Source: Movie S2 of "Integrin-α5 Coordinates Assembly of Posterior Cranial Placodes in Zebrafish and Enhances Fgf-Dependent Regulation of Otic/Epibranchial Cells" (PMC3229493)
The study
The authors ask whether Integrin-α5 (itga5), a receptor for extracellular matrix, has a role in how cranial placodes form in zebrafish embryos. Placodes are ectodermal thickenings that give rise to parts of the sensory organs and cranial ganglia.

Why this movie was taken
It is the itga5 knockdown recording, to be compared with a control embryo (Movie S1). A living pax2a:GFP embryo was injected at the one-cell stage with itga5 morpholino and cmv:RFP plasmid. Green reports the pax2a:GFP transgene, expressed in the otic/epibranchial domain, the midbrain-hindbrain border and, ectopically, hindbrain rhombomeres 3 and 5. Red marks a random mosaic of cells, inside or outside the green domain, so that individual cells can be followed. Single panel; the paper's stills from these movies have anterior up and lateral to the right, showing the right half. Fluorescence images were taken every 3 min, from 11.5 to 14.5 hours post fertilization. No clock or scale bar is visible in the frames supplied.

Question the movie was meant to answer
With itga5 knocked down, how do individual labelled cells in and around the otic/epibranchial domain behave over about three hours, and where do they end up?

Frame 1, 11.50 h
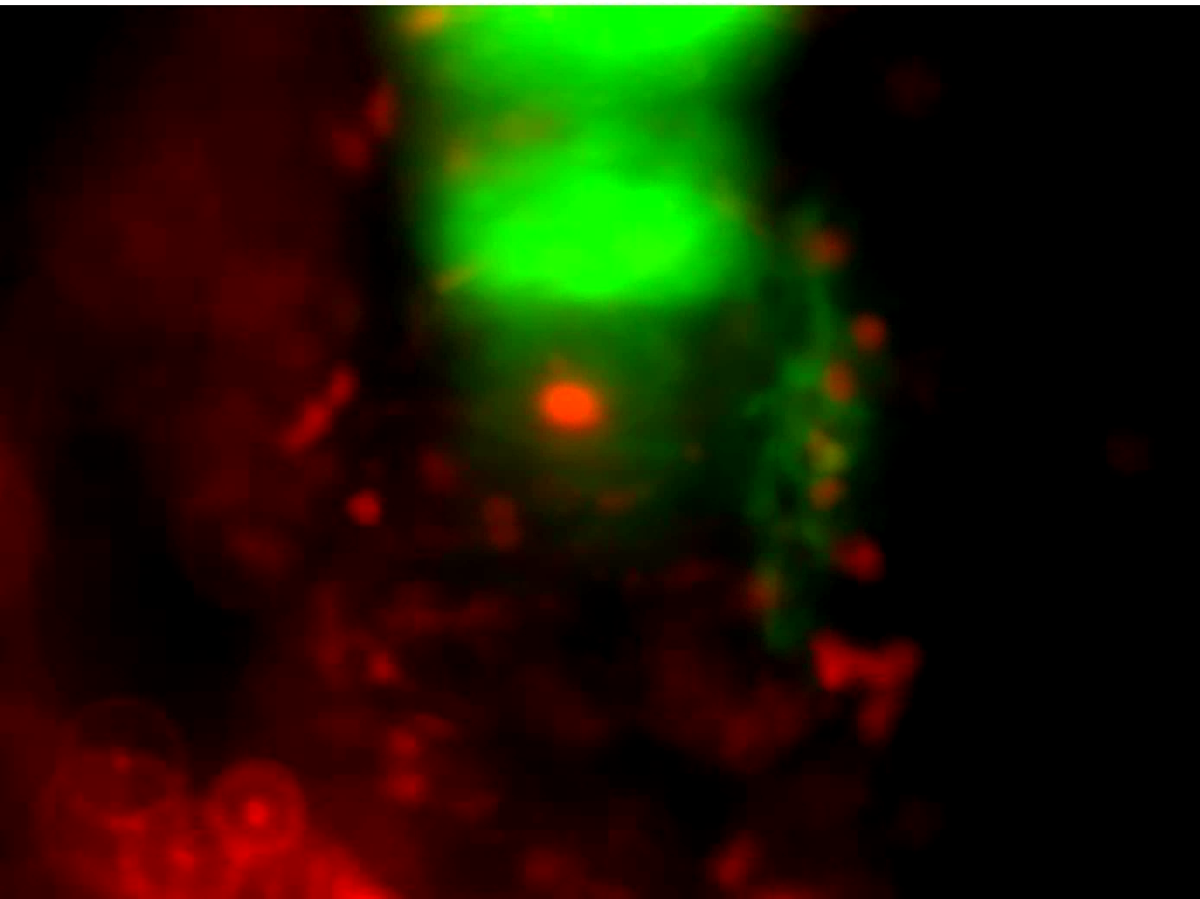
The frame shows a zebrafish embryo just after gastrulation, when the ectoderm beside the hindbrain is being set aside for the inner ear and epibranchial ganglia. In zebrafish generally, Fgf from the hindbrain and underlying mesendoderm induces pax2a in this ectoderm. Scattered cells then converge and pack into a thickened otic placode, while more lateral cells contribute to epibranchial placodes. Integrin-α5, paired with β1, binds fibronectin, so it could provide traction, orient movement, or support signalling and survival. Knocking it down tests whether cells still join the domain, keep direction and stay there.

At 11.5 h, induction has at least begun: the otic/epibranchial domain already expresses pax2a:GFP, as a dim, ragged strip along the right side of the hindbrain. Its loose, gappy texture suggests that the cells have not yet compacted. The much stronger neural signal is probably the midbrain-hindbrain border at the anterior edge, then rhombomere 3, with weaker rhombomere 5 behind, beside the strip.

Several RFP-labelled cells line the strip's lateral margin, at least one apparently also carries GFP, and a brighter cluster sits just past its posterior end. These are the cells to follow; the intense RFP spot near the midline overlies the hindbrain, outside the domain. One frame cannot show movement or a knockdown effect.

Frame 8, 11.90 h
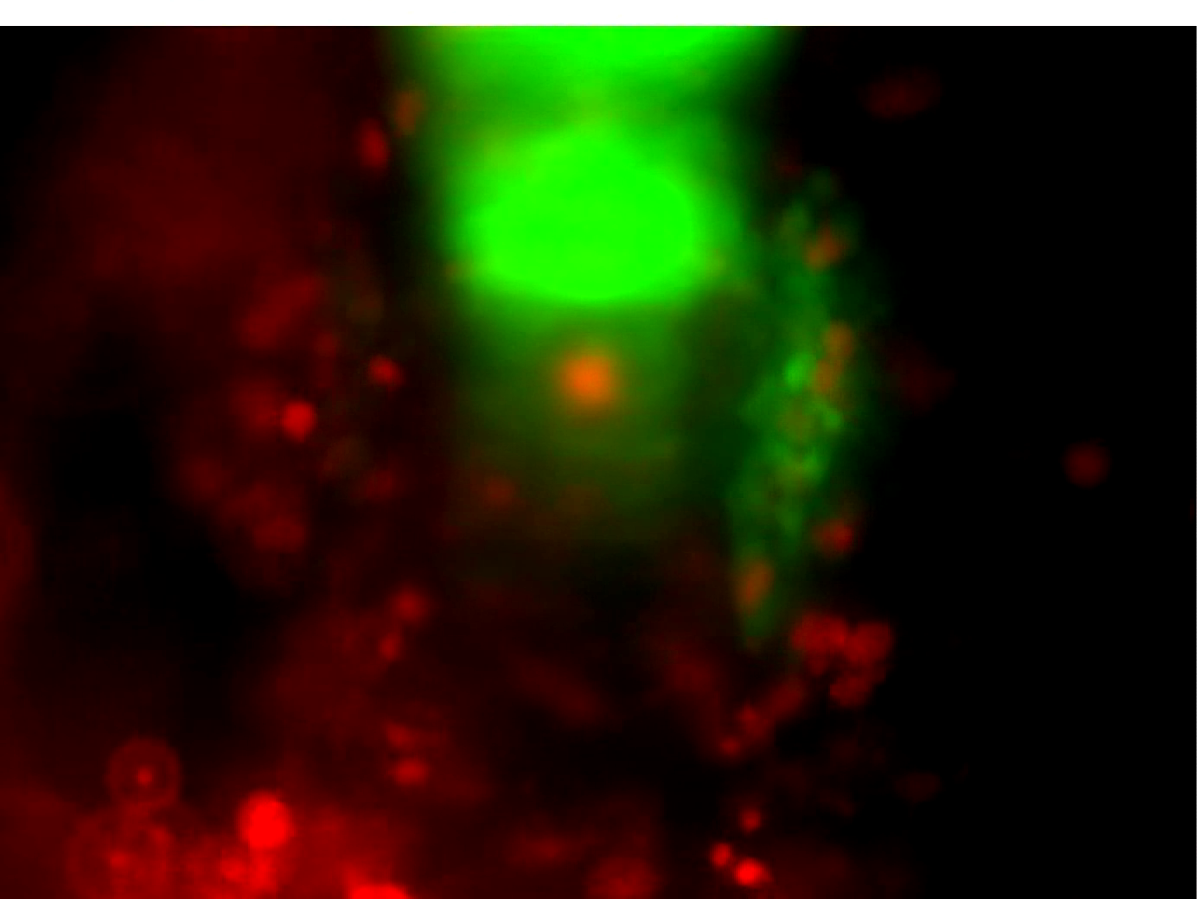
The otic/epibranchial ectoderm is converging toward the hindbrain despite the itga5 knockdown. Rhombomere 3 stays roughly centred, while an RFP-labelled cell far lateral to the domain, the marginal RFP cell at mid-length and the cluster behind the domain all shift medially. The far lateral cell moves most and the most anterior marginal cell barely moves. The mid-length cell has closed up against its labelled neighbour at the domain's edge, which suggests recruitment, although it shows no clear GFP yet. Neighbours largely keep their order, so much of this could be sheet-like convergence rather than independent crawling.

Pax2a:GFP becomes somewhat brighter and more granular in mid-domain, probably as reporter accumulates and cells pack closer. A focus change early in the interval also contributes, and may explain why the posterior cluster now resolves into rounded cells.

Some medial movement therefore persists at this stage, through remaining Integrin-α5, other adhesion systems or tissue-wide convergence. Whether it is slower or less directed requires the control.

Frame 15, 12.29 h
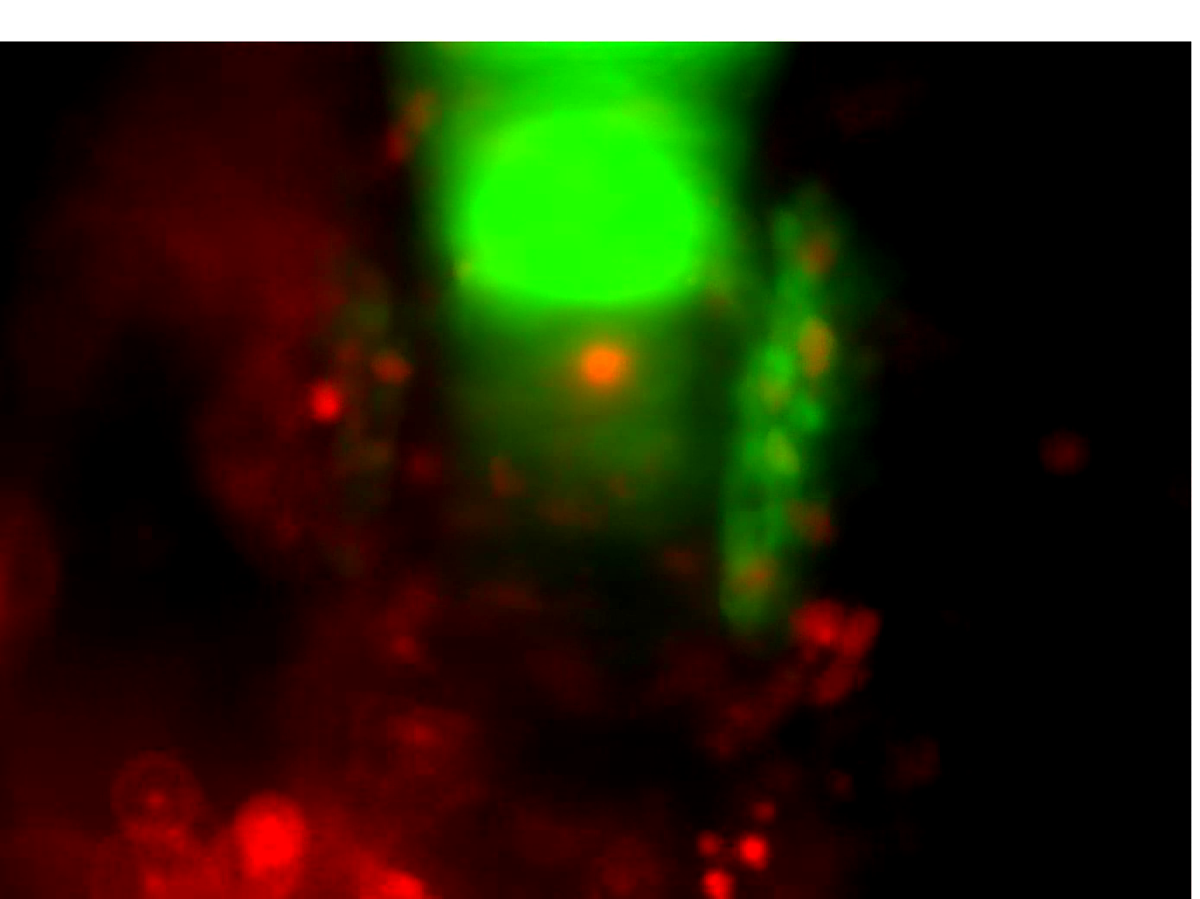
The otic/epibranchial domain is condensing. Its labelled lateral cells move toward the hindbrain while the RFP cell inside its posterior end barely shifts, so the strip narrows and its gaps begin to close. Pax2a:GFP brightens gradually and individual cells stand out, probably through reporter accumulation and tighter packing, although focus varies.

The mid-length labelled pair now looks like one compact, more GFP-positive body. This supports recruitment, but overlapping cells could look the same. Behind it, the posterior-lateral RFP cell comes up against the domain's edge without clear GFP of its own. The far lateral cell advances steadily, still far from the domain. The posterior cluster moves less and stays outside, GFP-negative.

RFP cells on the opposite side also approach the midline, which argues against simple sideways drift. Neighbours still keep their order, so tissue-wide convergence remains sufficient to explain most of the movement. So far, the knockdown has not stopped assembly; any loss of speed or direction must be judged against the control.

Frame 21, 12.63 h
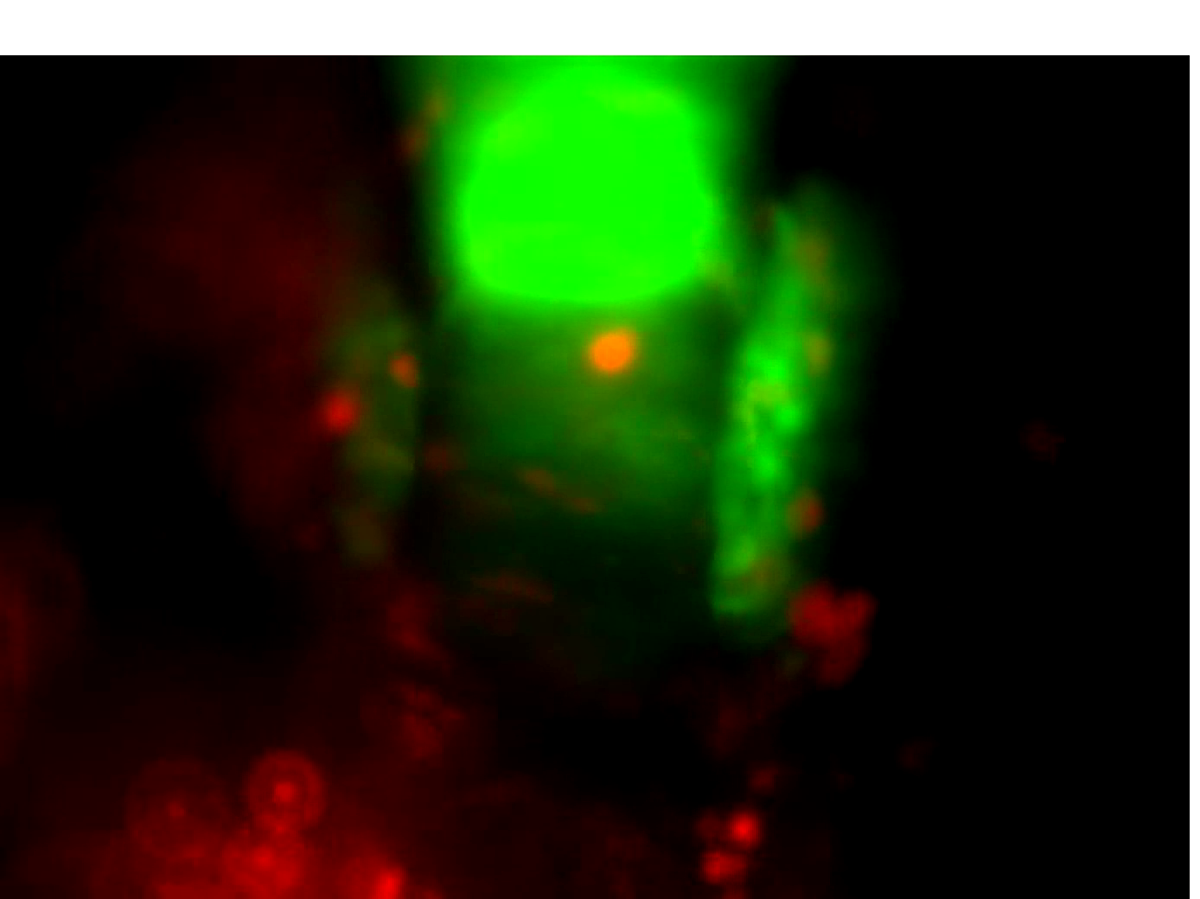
The otic/epibranchial domain continues to consolidate more than it gains visible recruits. Pax2a:GFP brightens most at mid-domain late in the interval, gaps fill, and the edge facing the hindbrain becomes smoother. This fits reporter accumulation with closer packing, although focus also changes. The opposite domain now appears as a continuous, faint band, suggesting that assembly proceeds on both sides.

The main change of shape is inside the domain. Two rounded double-labelled cells at its middle lose their outlines from about 12.46 h and become a thin, bent, branched streak, as if stretching between neighbours; breaking up is the other reading.

The marginal pair does not enter. It separates again: the brighter cell stays at the lateral edge, while the dimmer one slips forward toward the foremost marginal cell and blurs. The posterior-lateral cell edges medially and touches the boundary without clear GFP of its own. The far lateral cell still heads inward, well outside the domain; its dimming may mean it is leaving focus. The GFP-negative posterior cluster tightens behind the domain without entering. Itga5 knockdown therefore leaves inward movement detectable, but contact with the domain has not yet become entry.

In the hindbrain, RFP cells stretched across its width are probably neural progenitors elongating as the keel forms.

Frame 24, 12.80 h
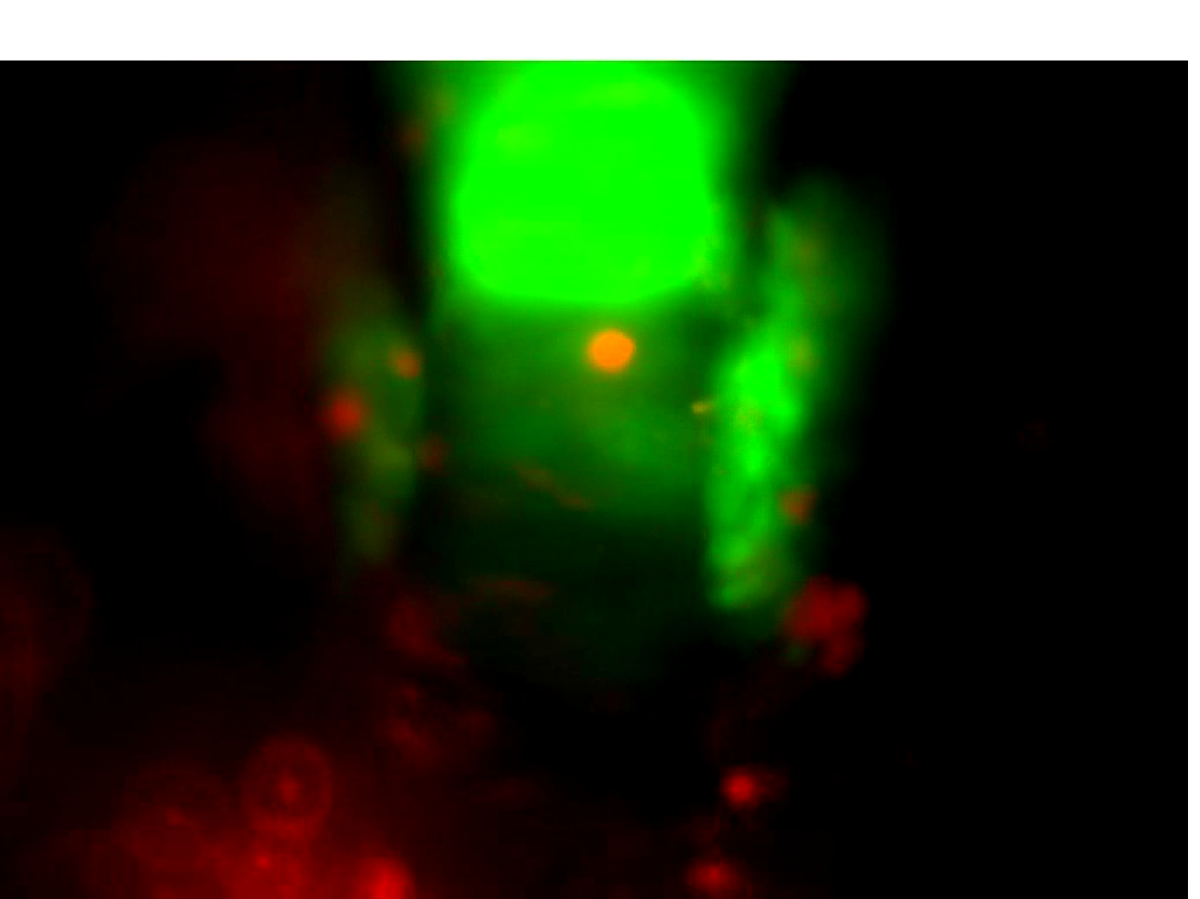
A double-labelled cell inside the otic/epibranchial domain appears to extend toward the hindbrain. The branched streak at mid-domain sends its inner end out past the hindbrain-facing edge at 12.69 h, and this end then lies in the gap as a small spot nearly separate from the domain, while the RFP left inside becomes dim and patchy. The spot is much smaller than neighbouring labelled cells, so it is probably a protrusion tip or shed fragment; a cell squeezing out of the domain is less likely. One such event says little about the knockdown.

Elsewhere, the posterior-lateral cell, the GFP-negative cluster and the domain's posterior end shift together medially and slightly forward, as expected if tissue-wide convergence carries them. Neither labelled group clearly enters the domain. Farther back, one of two adjacent RFP cells moves steadily forward while its neighbour barely advances, so some cells do move independently, though their layer is unknown. Mid-domain pax2a:GFP brightens, but blurring makes tighter packing uncertain.

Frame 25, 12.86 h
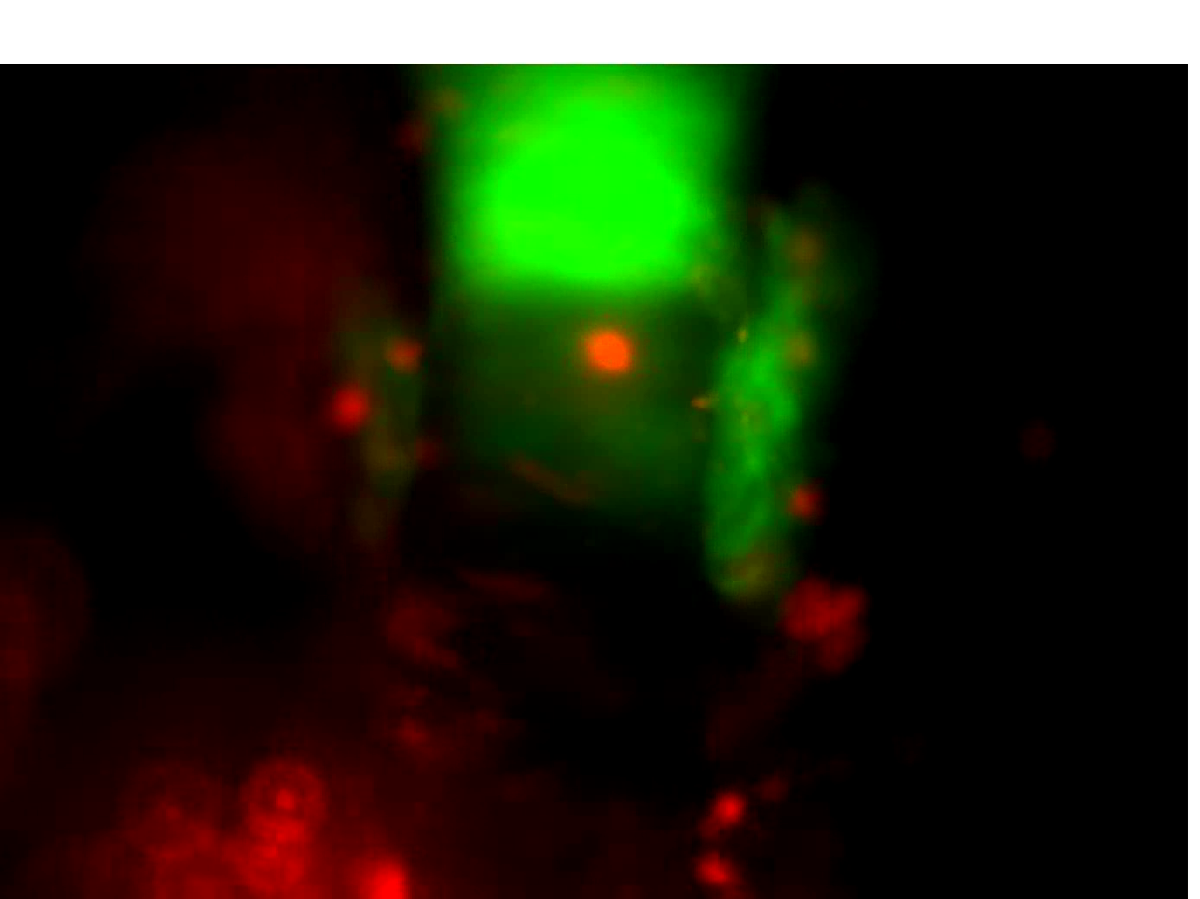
The otic/epibranchial cells largely hold their arrangement over these few minutes. Pax2a:GFP falls at once in the domain, hindbrain and midbrain-hindbrain border while much RFP sharpens. That is too fast and too widespread for reporter loss, so it reflects focus or exposure; some of the earlier mid-domain brightening may have too.

The clearer view shows a granular domain with an RFP-labelled cell still inside its posterior end. Both anterior marginal cells stay at the lateral edge, and the posterior-lateral cell and GFP-negative cluster remain outside. The far lateral cell is visible again, still well away, so its earlier dimming was probably loss of focus.

The small double-labelled spot in the gap stays put and does not enlarge, which weakens the idea of a cell squeezing out. A second speck at the domain's hindbrain-facing edge could be another protrusion or debris. Knockdown cells therefore stay in place here, but this interval is too short to judge their migration.

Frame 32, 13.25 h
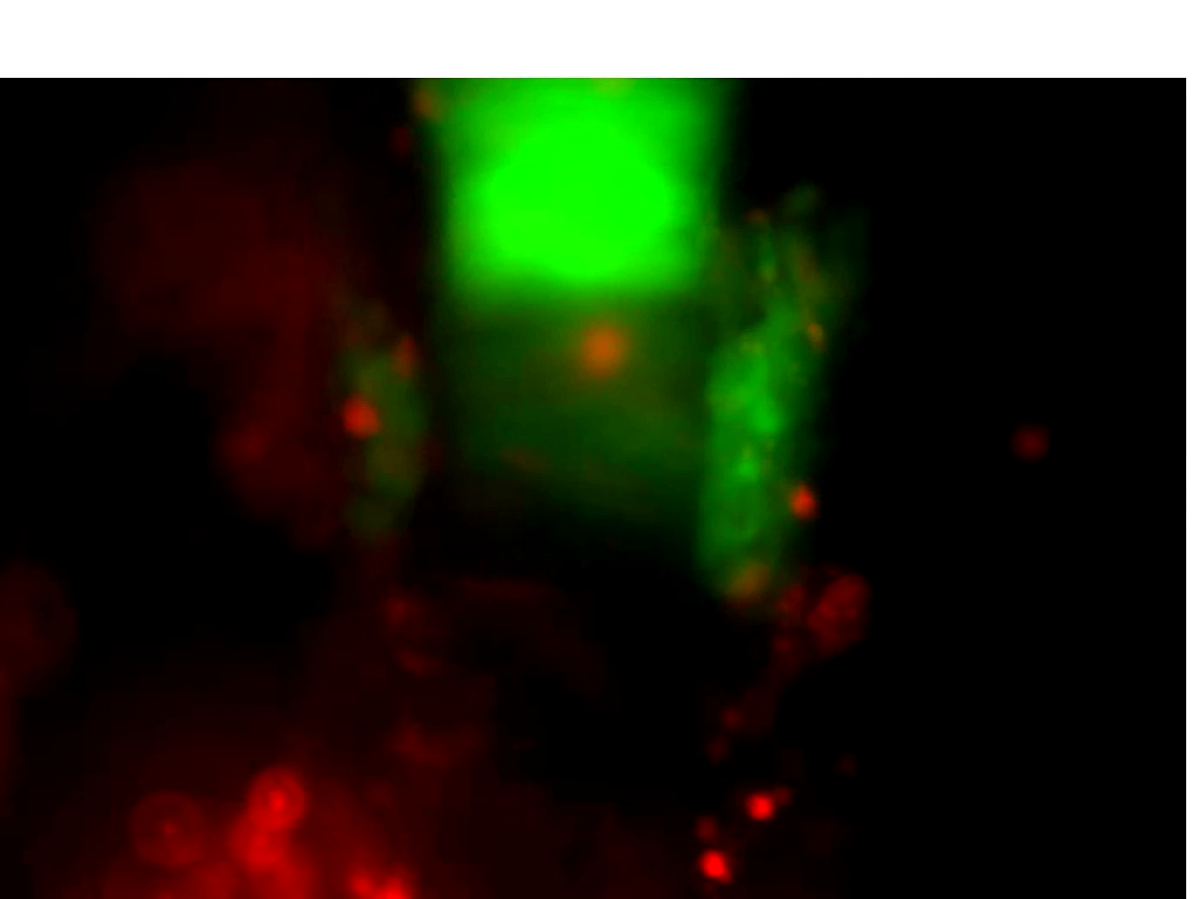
The otic/epibranchial domain now mostly holds its position, and medial convergence has nearly stalled for its labelled neighbours. Measured against the hindbrain, the posterior-lateral RFP cell stays at the boundary and the far lateral cell, which earlier advanced steadily, scarcely moves. The span across both domains shrinks by only about 1%. In the control embryo it still shrinks by about 7% over the same time, so a normal slowing is less likely and weak traction or guidance without Integrin-α5 more so, although one embryo of each kind could also differ in stage.

Clearer focus resolves cell outlines and gaps in the strip, which is no narrower than before. Its anterior end is frayed. There the foremost marginal RFP cell blurs and draws out into a thin streak, and the cell left from the marginal pair shrinks to a small spot at the lateral edge, possibly through stretching, fragmentation or loss of focus. The double-labelled spot beside the hindbrain is still sharp at 13.03 h, at least 20 min after it emerged, and is lost at the next refocusing, so its fate is unknown.

The GFP-negative cluster remains outside, now looser, with small RFP bodies behind it. These could be dying-cell fragments, though refocusing also reveals small objects. On the opposite side, an RFP cell shifts slightly medially and overlaps the faint domain's lateral edge, so some inward movement persists.

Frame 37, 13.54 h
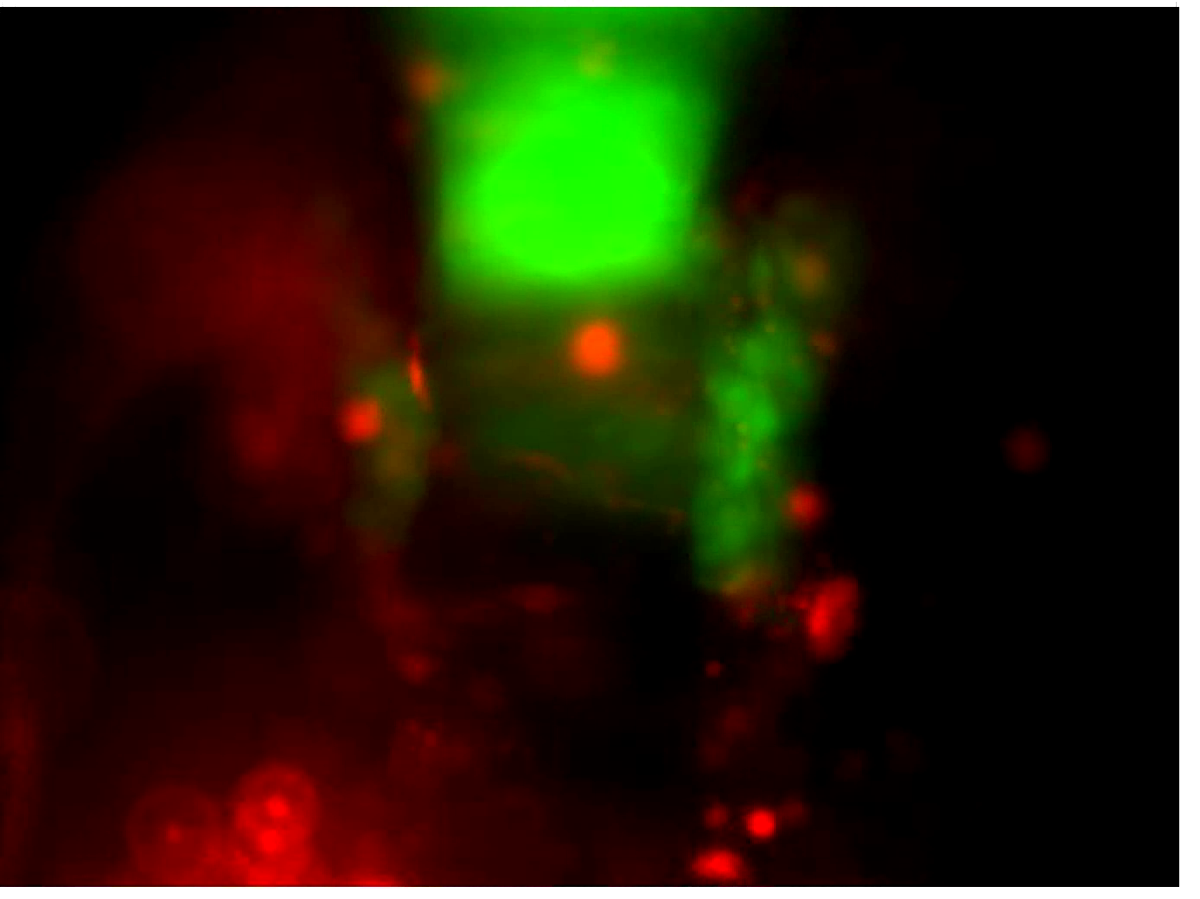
The otic/epibranchial domain on the right is holding its place and width, so the stall in convergence continues. The posterior-lateral RFP cell still touches its lateral edge without entering, and the far lateral cell moves only slightly. The GFP-negative cluster draws into a compact body with specks on its domain-facing side, but stays outside.

The clearest change is on the opposite side. An RFP cell at the domain's hindbrain-facing edge slides backward and slightly medially, lengthening into a thin spindle along that edge, while its rounded RFP neighbour at the lateral edge stays put. It is probably crawling or being squeezed along the tissue boundary, so cells lacking normal Integrin-α5 levels can still change shape and shift independently. Its layer and placodal identity are unknown.

At the right domain's frayed anterior end, the foremost marginal cell looks rounded again, with GFP around it, so its streak was a passing stretch or blur and it had not broken up. The spot left from the marginal pair stays small, at the lateral edge. RFP brightens abruptly throughout the embryo late on, indicating refocusing or exposure rather than expression.

